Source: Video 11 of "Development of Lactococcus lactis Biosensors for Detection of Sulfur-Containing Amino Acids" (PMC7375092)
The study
The authors build Lactococcus lactis strains that report methionine or cysteine, and test them on known amino acid concentrations and alongside other lactococcal strains.

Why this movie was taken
It is one of three co-cultures comparing wild type, codY and rel deletion strains. Two strains are mixed on a thin agarose layer at 30°C: the biosensor WTmet (GFP+, constitutive green fluorescence), which cannot make methionine and lacks peptide transporters and the proteinase PrtP, and a rel deletion mutant carrying a PrtP plasmid (GFP-, unlabelled), able to use casein. Rel makes and degrades the alarmone (p)ppGpp. The medium contains casein and 19 amino acids but no added methionine. Single panel: overlay of bright-field (grey) and GFP (green). Green marks biosensor cells, not methionine itself. 138 frames; frame interval and scale not stated. The black strip at the bottom of the first frame is not explained.

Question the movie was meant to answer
Do the GFP+ biosensor cells grow beside the rel mutant without added methionine, and how do the two populations change over time?

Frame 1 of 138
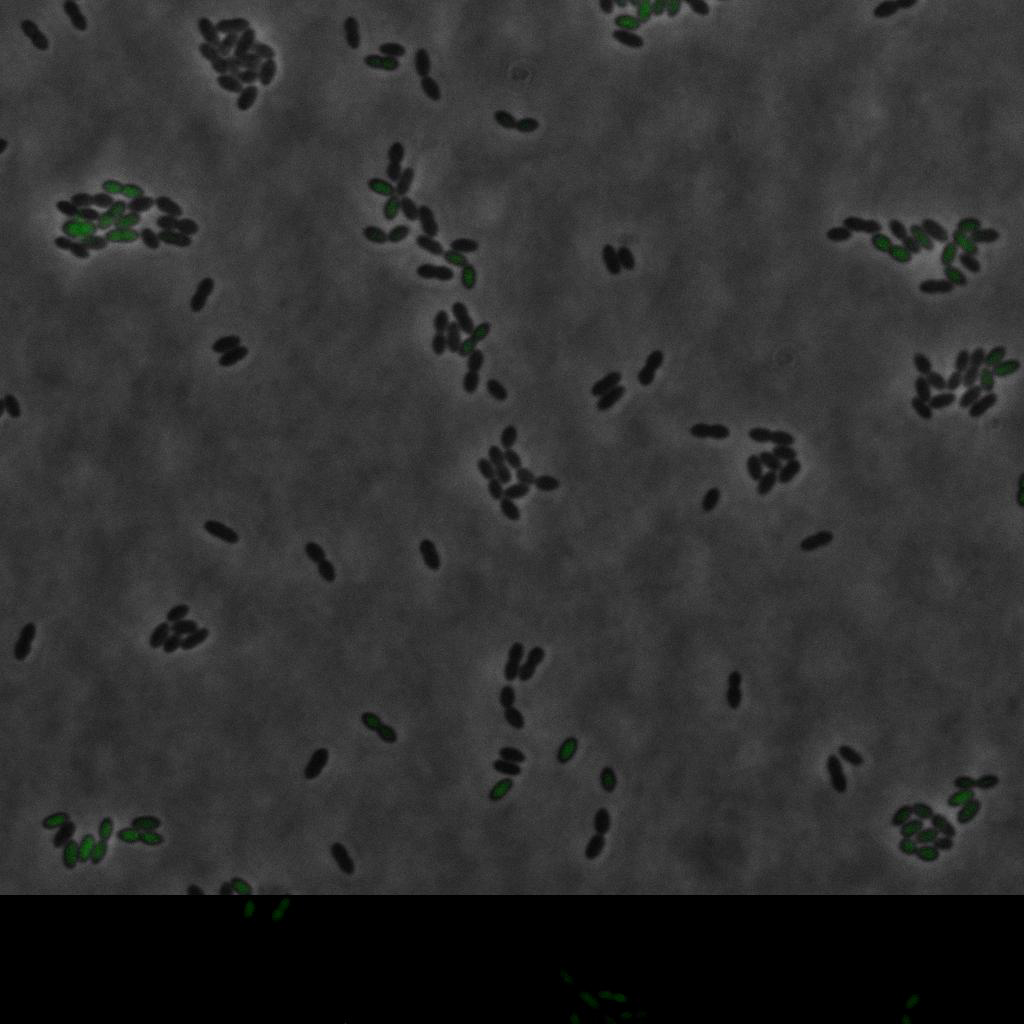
Two *Lactococcus lactis* strains share this agarose layer, and one should depend on the other for methionine. The unlabelled rel mutant carries PrtP, a proteinase that in lactococci is anchored to the cell wall and cuts casein into peptides. These are normally imported and broken down to amino acids by internal peptidases. The GFP+ biosensor can neither make methionine nor use those peptides, so with the other 19 amino acids supplied, its growth should report free methionine, probably leaked by its neighbours. Losing Rel removes (p)ppGpp control of the amino acid starvation response, which might change how much methionine escapes.

At the start the population is sparse, with ample open space. The ovoid cells lie singly, in pairs and in small clusters, and many pairs are constricted at the middle, showing that they were dividing recently or still are. Unlabelled cells outnumber GFP+ cells, many of which already touch them in mixed clusters; these cannot be clones of one founder, so the strains were probably deposited together. A few groups are mostly GFP+. GFP brightness varies between biosensor cells, so the dimmest may pass for rel mutants. Bright-field is missing from the bottom strip, where only GFP+ cells can be seen. Growth cannot be judged yet.

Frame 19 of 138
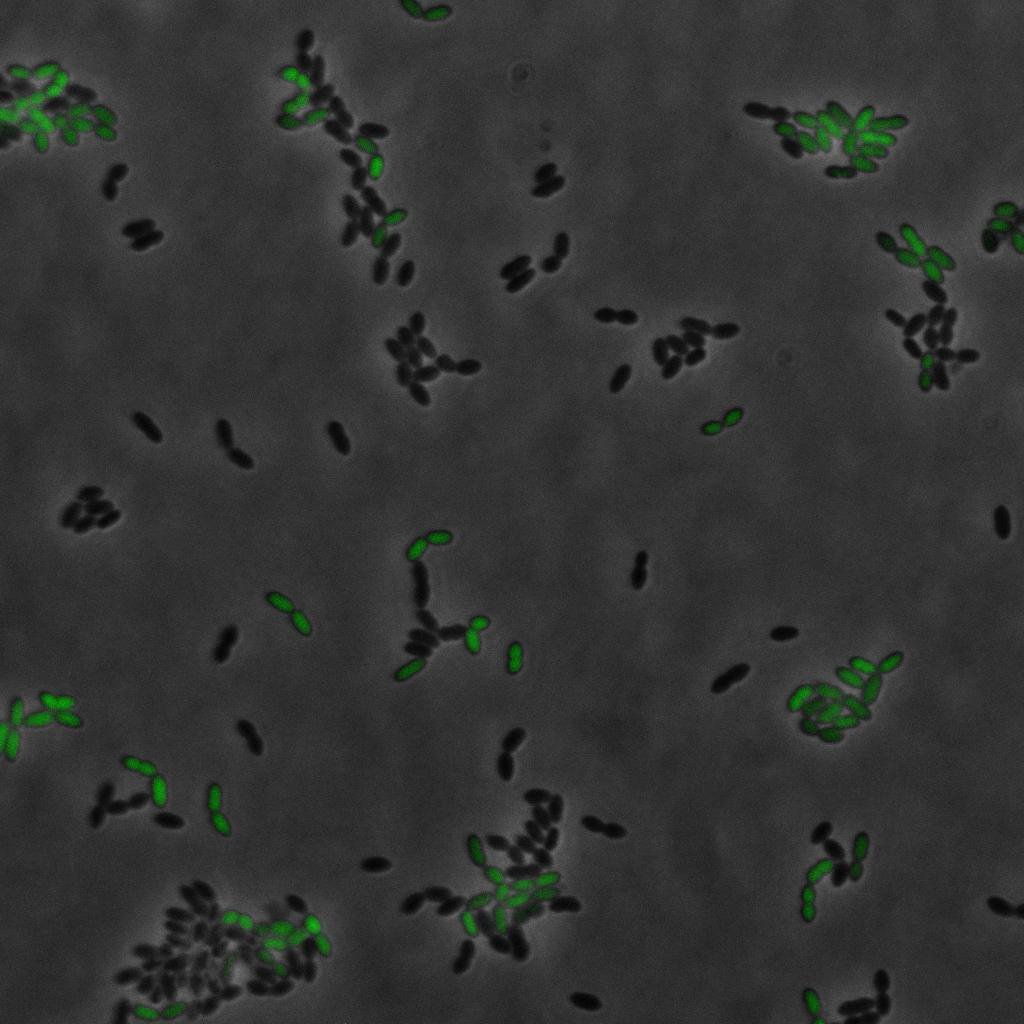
The biosensor has come out of lag ahead of its partner: GFP+ cells lengthen, constrict and begin to divide, gaining roughly 40-55% in outline area, while most unlabelled cells keep nearly the same size and arrangement. Isolated biosensor cells, once single ovoids, are now constricted pairs without touching an unlabelled neighbour, so contact is not needed. Their methionine could have diffused from rel cells already cutting casein. Carried-over internal or medium methionine could also help, but seems insufficient alone: in the companion co-culture with wild-type PrtP+ cells, on medium of the same description, biosensor cells hardly enlarge and stay as singles and pairs. That comparison is not decisive, because the wild type grows fast and may take up any traces first.

GFP changes little at first, then climbs steadily. Because its promoter is constitutive, this probably reflects renewed protein synthesis and chromophore maturation rather than methionine directly. Several cells that looked unlabelled at the start, including a lone pair and many in one mixed cluster, now glow, so my first impression undercounted the biosensor. The unlabelled cells' delay may mean that loss of Rel slows adaptation, but their previous culture could also explain it.

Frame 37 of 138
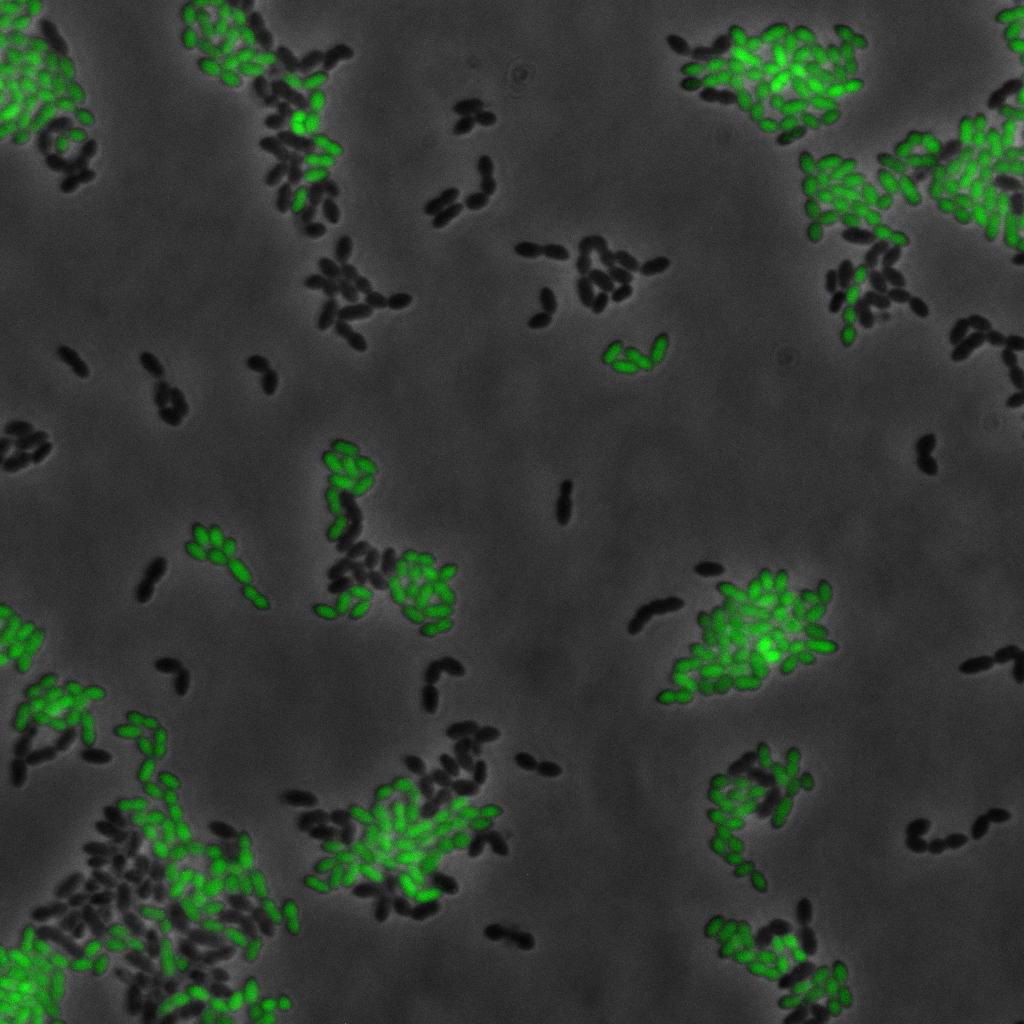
The biosensor is now growing exponentially, while the rel mutant is only slowly leaving its lag. The mostly GFP+ group of about 17 cells has become a dense microcolony several times larger, and two biosensor pairs at the edge of a small rel cluster have merged into a colony of about 20 cells. After about two doublings, methionine carried inside the cells should be well diluted, so internal reserves explain this growth less well; traces in the medium remain possible.

Growth is fairly even across the field. A biosensor pair lying alone expands about 2.5-fold over this interval and another free pair about 2.7-fold, so the lone group, now about five cells, is small mainly because it began as a single constricted cell. Biosensor cells with few rel neighbours thrive too, so any supply must diffuse across cell-free agarose and is well mixed at this scale. Their daughters first stay joined in short chains of four or so, then fold into compact clusters.

Several unlabelled pairs have extended into short chains, but others barely changed; isolated rel clusters gain only a quarter to a third. If they are the source, casein cutting and leakage apparently do not require rapid growth. PrtP cost alone is an unlikely brake, because wild-type cells with PrtP grow vigorously in the companion co-culture; loss of Rel may matter. GFP is brightest inside large colonies, probably partly from crowded or overlapping cells.

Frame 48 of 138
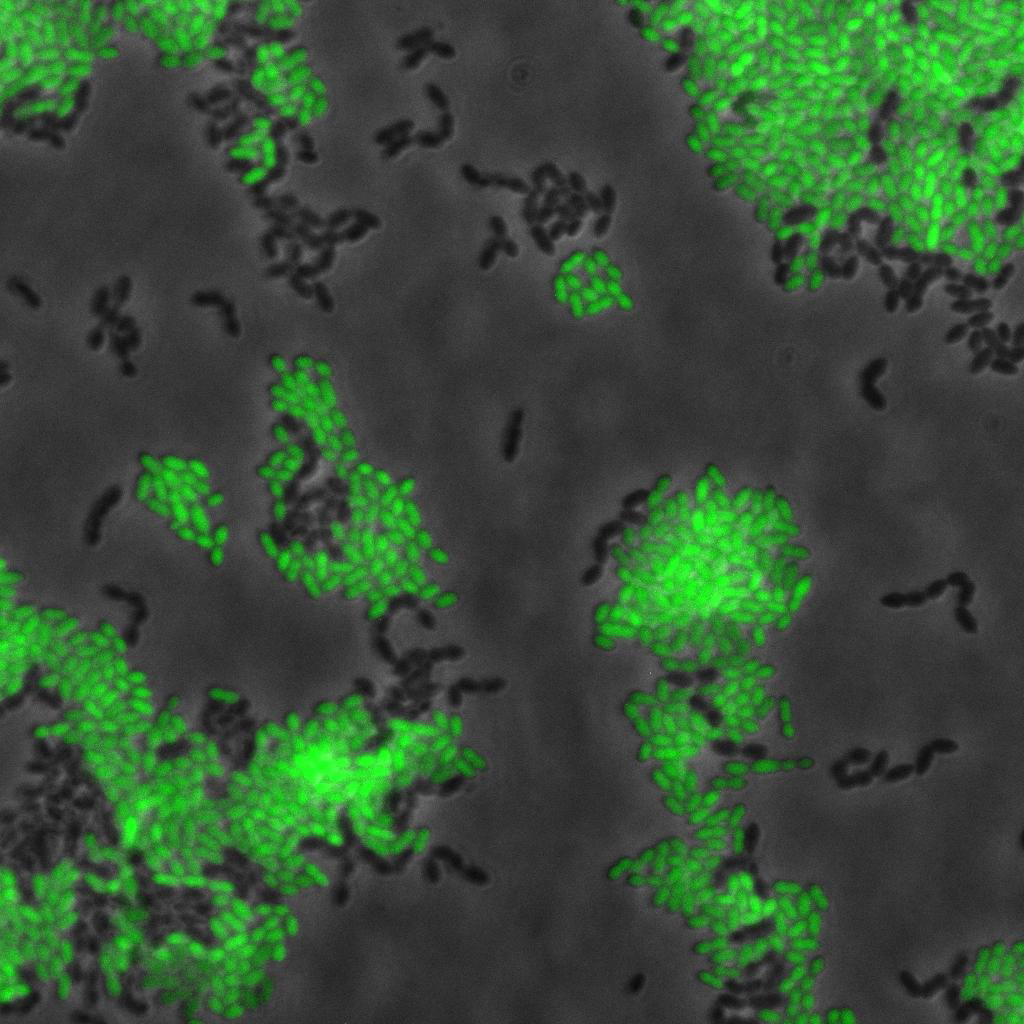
The biosensor keeps growing exponentially and now makes up most of the biomass, while the rel mutant advances slowly. The lone five-cell biosensor colony has reached roughly 18 cells, nearly two doublings, matching other small colonies, so distance from rel cells still imposes no visible penalty.

Dividing biosensor cells push outward until neighbouring colonies fuse, trapping rel cells within them or displacing them to the margins. Colony centres become blurred and much brighter, probably because crowded cells buckle into a second layer; this need not mean more GFP per cell.

Rel growth is uneven: some pairs become chains of about four cells, others hardly change. The chains show that daughters stay attached after division, perhaps through weak autolysin activity; in other L. lactis strains, loss of the autolysins AcmA and AcmD lengthens chains (PMC3738550). Methionine evidently still meets the biosensor's rising demand. Without a biosensor-only comparison, medium traces cannot be strictly separated from rel-derived methionine, but the biosensor's near-standstill beside wild-type PrtP+ cells argues against the medium alone.

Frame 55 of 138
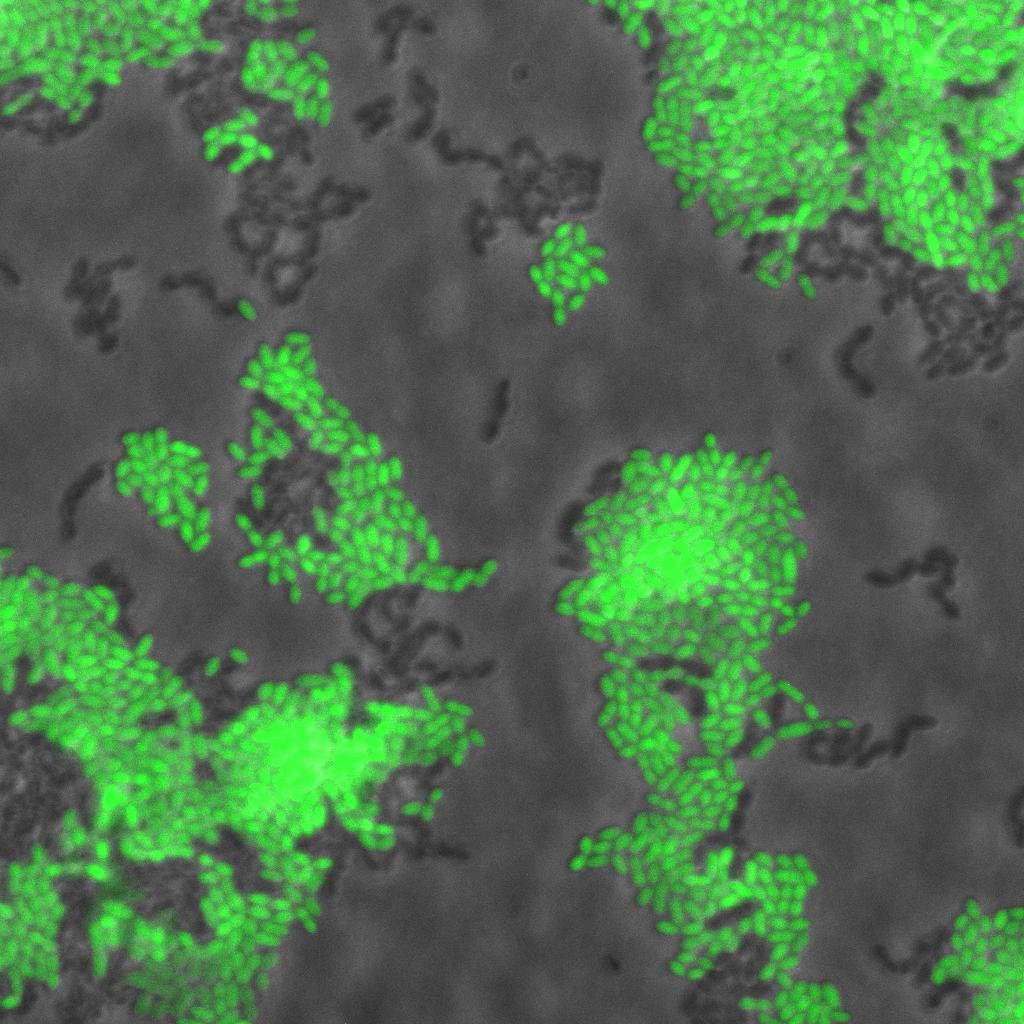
The biosensor's exponential phase is ending abruptly. The small lone colony, which had nearly doubled twice over the previous interval, now rises only from about 18 to roughly 25 cells, and most of that gain comes early; total GFP+ area was growing about 8% per frame and now gains only 1-2%. The lone colony, a second small colony and the large mound all slow within the same few frames. Local crowding cannot explain that, so a limit shared across the agarose is more likely: probably the larger biosensor population has exhausted the diffusible methionine, although lactic acid or another nutrient could do the same.

GFP+ cells look brighter, but most of this comes from rising bright-field intensity added to the overlay. In single-layer colonies the GFP contribution itself gains about a tenth at most, so accumulation in undiluted cells is at best slight.

Some rel chains lengthen and bend into loops, whereas the lone pair barely grows. The rel cells' loss of contrast is probably defocus rather than lysis. One biosensor cell leaves the edge of its colony between two frames and comes to rest against the tip of a nearby rel chain; L. lactis has no flagella, so it was probably carried by liquid or pushed free.

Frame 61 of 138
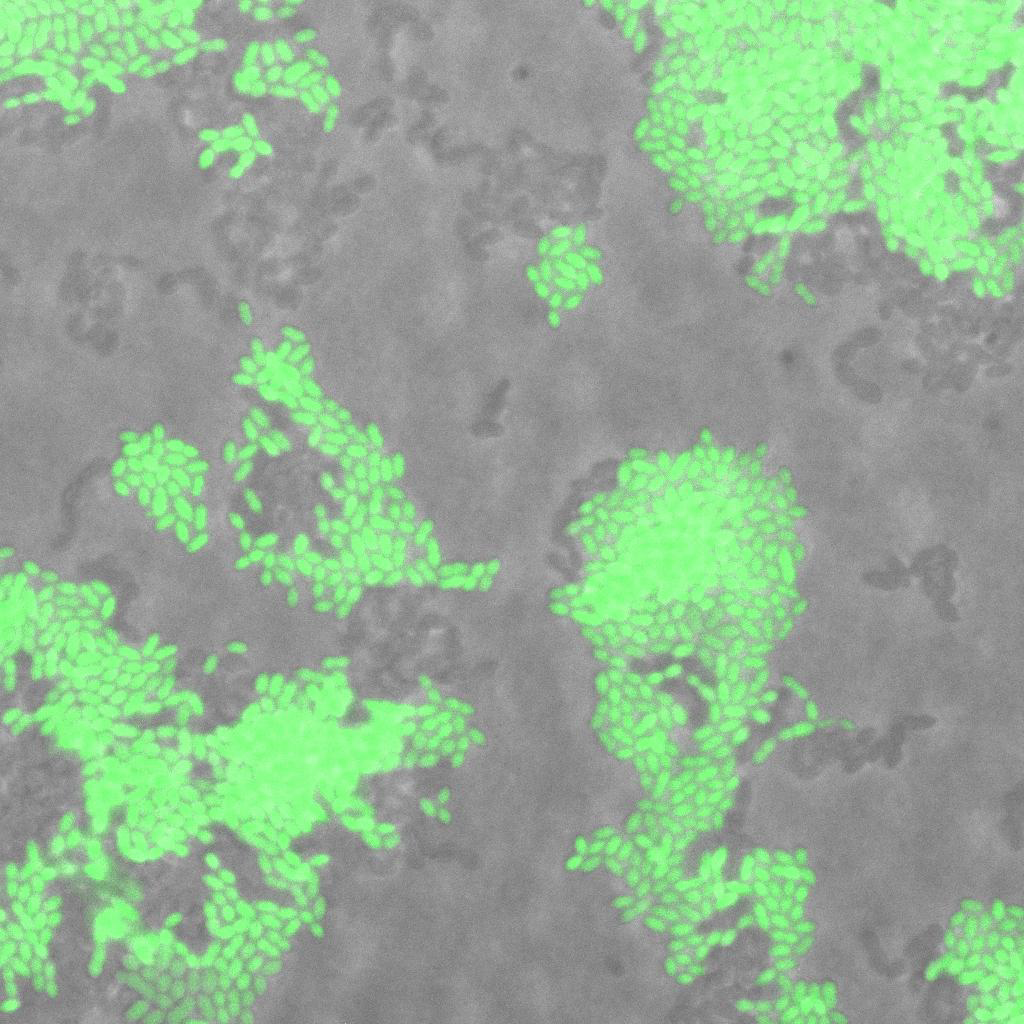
The biosensor has almost stopped growing, while parts of the rel population are still slowly changing. The two small GFP+ colonies keep nearly the same outline and cell number, and the large mound barely widens. The few GFP+ cells beside a rel cluster mainly separate and turn, which could be the last divisions being completed without much new biomass.

Rel cells continue modestly: the lone pair gains a cell at one end and bends, a nearby C-shaped chain thickens and curls, and another chain folds into a knot. Chains trapped inside biosensor colonies also bow outward, and gaps open around them, probably because they elongate against cells that no longer push back.

That contrast fits methionine shortage better than a general arrest by acid or nutrient loss, since rel cells can still draw methionine from casein peptides. However, the strains may differ in acid tolerance. Background brightness rises strongly across the field and drives most GFP+ cells to the display limit, so GFP per cell cannot be followed here.

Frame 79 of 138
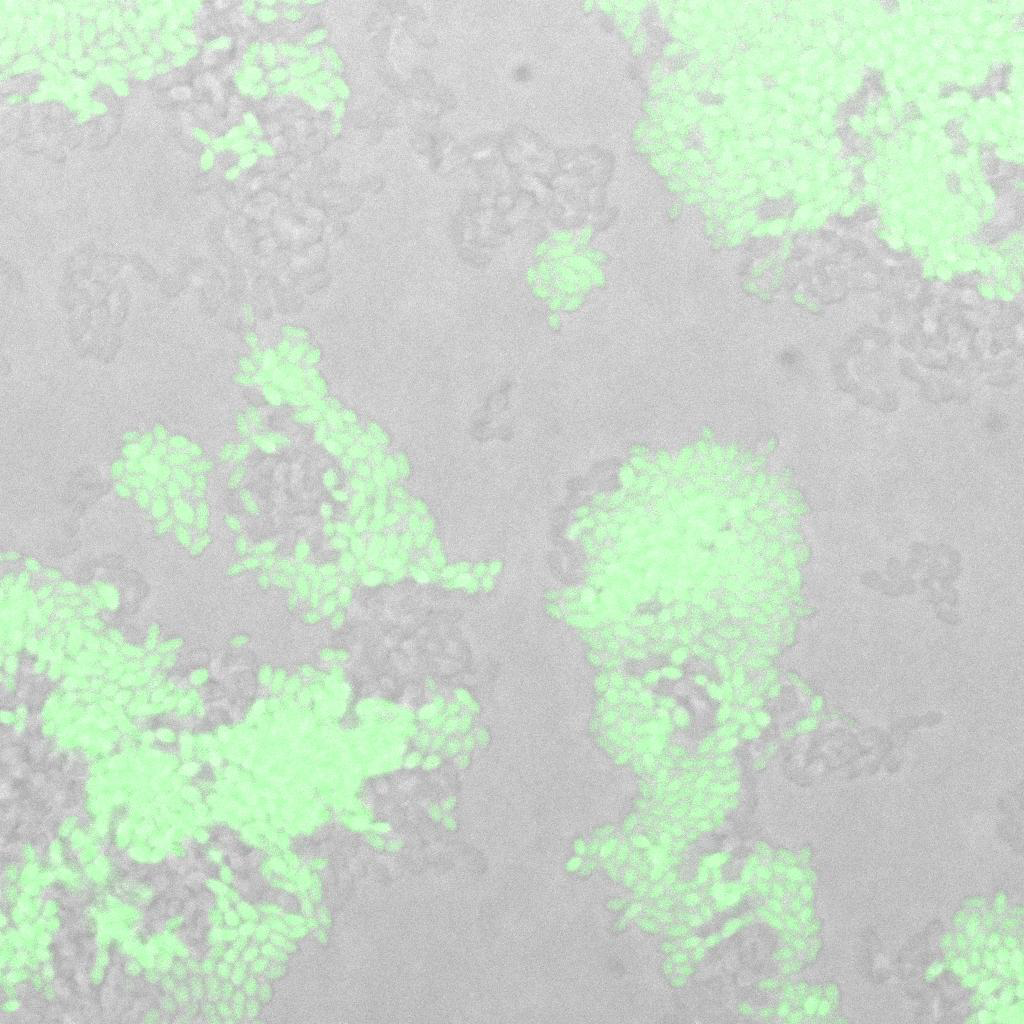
The biosensor has reached a plateau, while the rel mutant adds a little more biomass and then settles. The small GFP+ colonies, and even the mound with open agarose beside it, hold almost the same outlines, so space is not what stops them. Several unlabelled chains thicken and coil into knots, mostly early in this interval; by its end their arrangement is nearly fixed. The former C-shaped chain has become a compact tangle, and rel clusters fill out next to the biosensor. Coiling is expected if attached daughters elongate while the chain drags on the agarose.

Continued rel growth argues against sudden exhaustion of a shared nutrient, and probably reflects access to casein peptides. Yet it brings no visible renewal of biosensor growth, so little methionine may now escape. The biosensor may have used up an early release by rel cells or a finite trace; acid sensitivity could also hold it back.

The biosensor also begins to lose GFP signal. The bright-field level first rises and clips the overlay, but once it is steady, GFP still falls in single-layer colonies, to under a third of its level before clipping. Bleaching without replacement or a more acidic cytoplasm could cause this; intact outlines give no sign of widespread lysis.

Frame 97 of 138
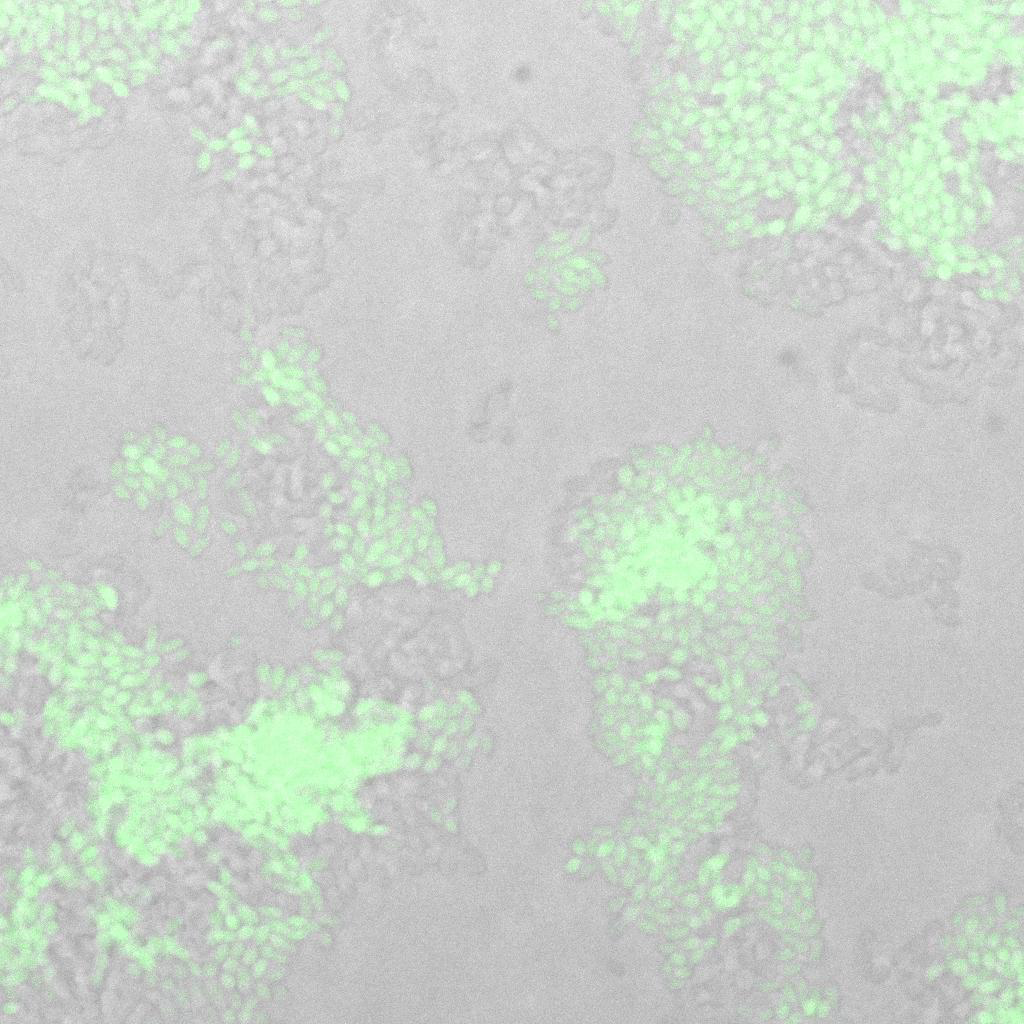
Both strains now appear close to arrest, and the biosensor keeps losing GFP signal without losing its cells. GFP+ colonies keep their outlines and cell number, yet their fluorescence falls steadily, roughly halving in the small lone colony. The fall is most obvious in single-layer colonies and along the margin of the mound. Crowded centres stay bright, probably because overlapping cells add their signals and many still lie at the display limit. Faded cells remain visible as intact outlines, which argues against widespread lysis, and the steady background makes a bright-field change unlikely.

Since the promoter is constitutive, fading does not report falling methionine directly. Starved cells may no longer replace bleached GFP; alternatively, lactic acid may have lowered cytoplasmic pH, which quenches many GFP variants. Arrest alone need not have this effect: beside the codY mutant, stalled biosensor cells stay bright long after growth stops. That field is sparser and so perhaps less acid, but its illumination may also differ.

Rel chains and coils barely change, so their slow growth has mostly ended too. My earlier argument against a shared limit now weakens: methionine shortage may have stopped the biosensor first, but acidification or general nutrient depletion could now restrain both.

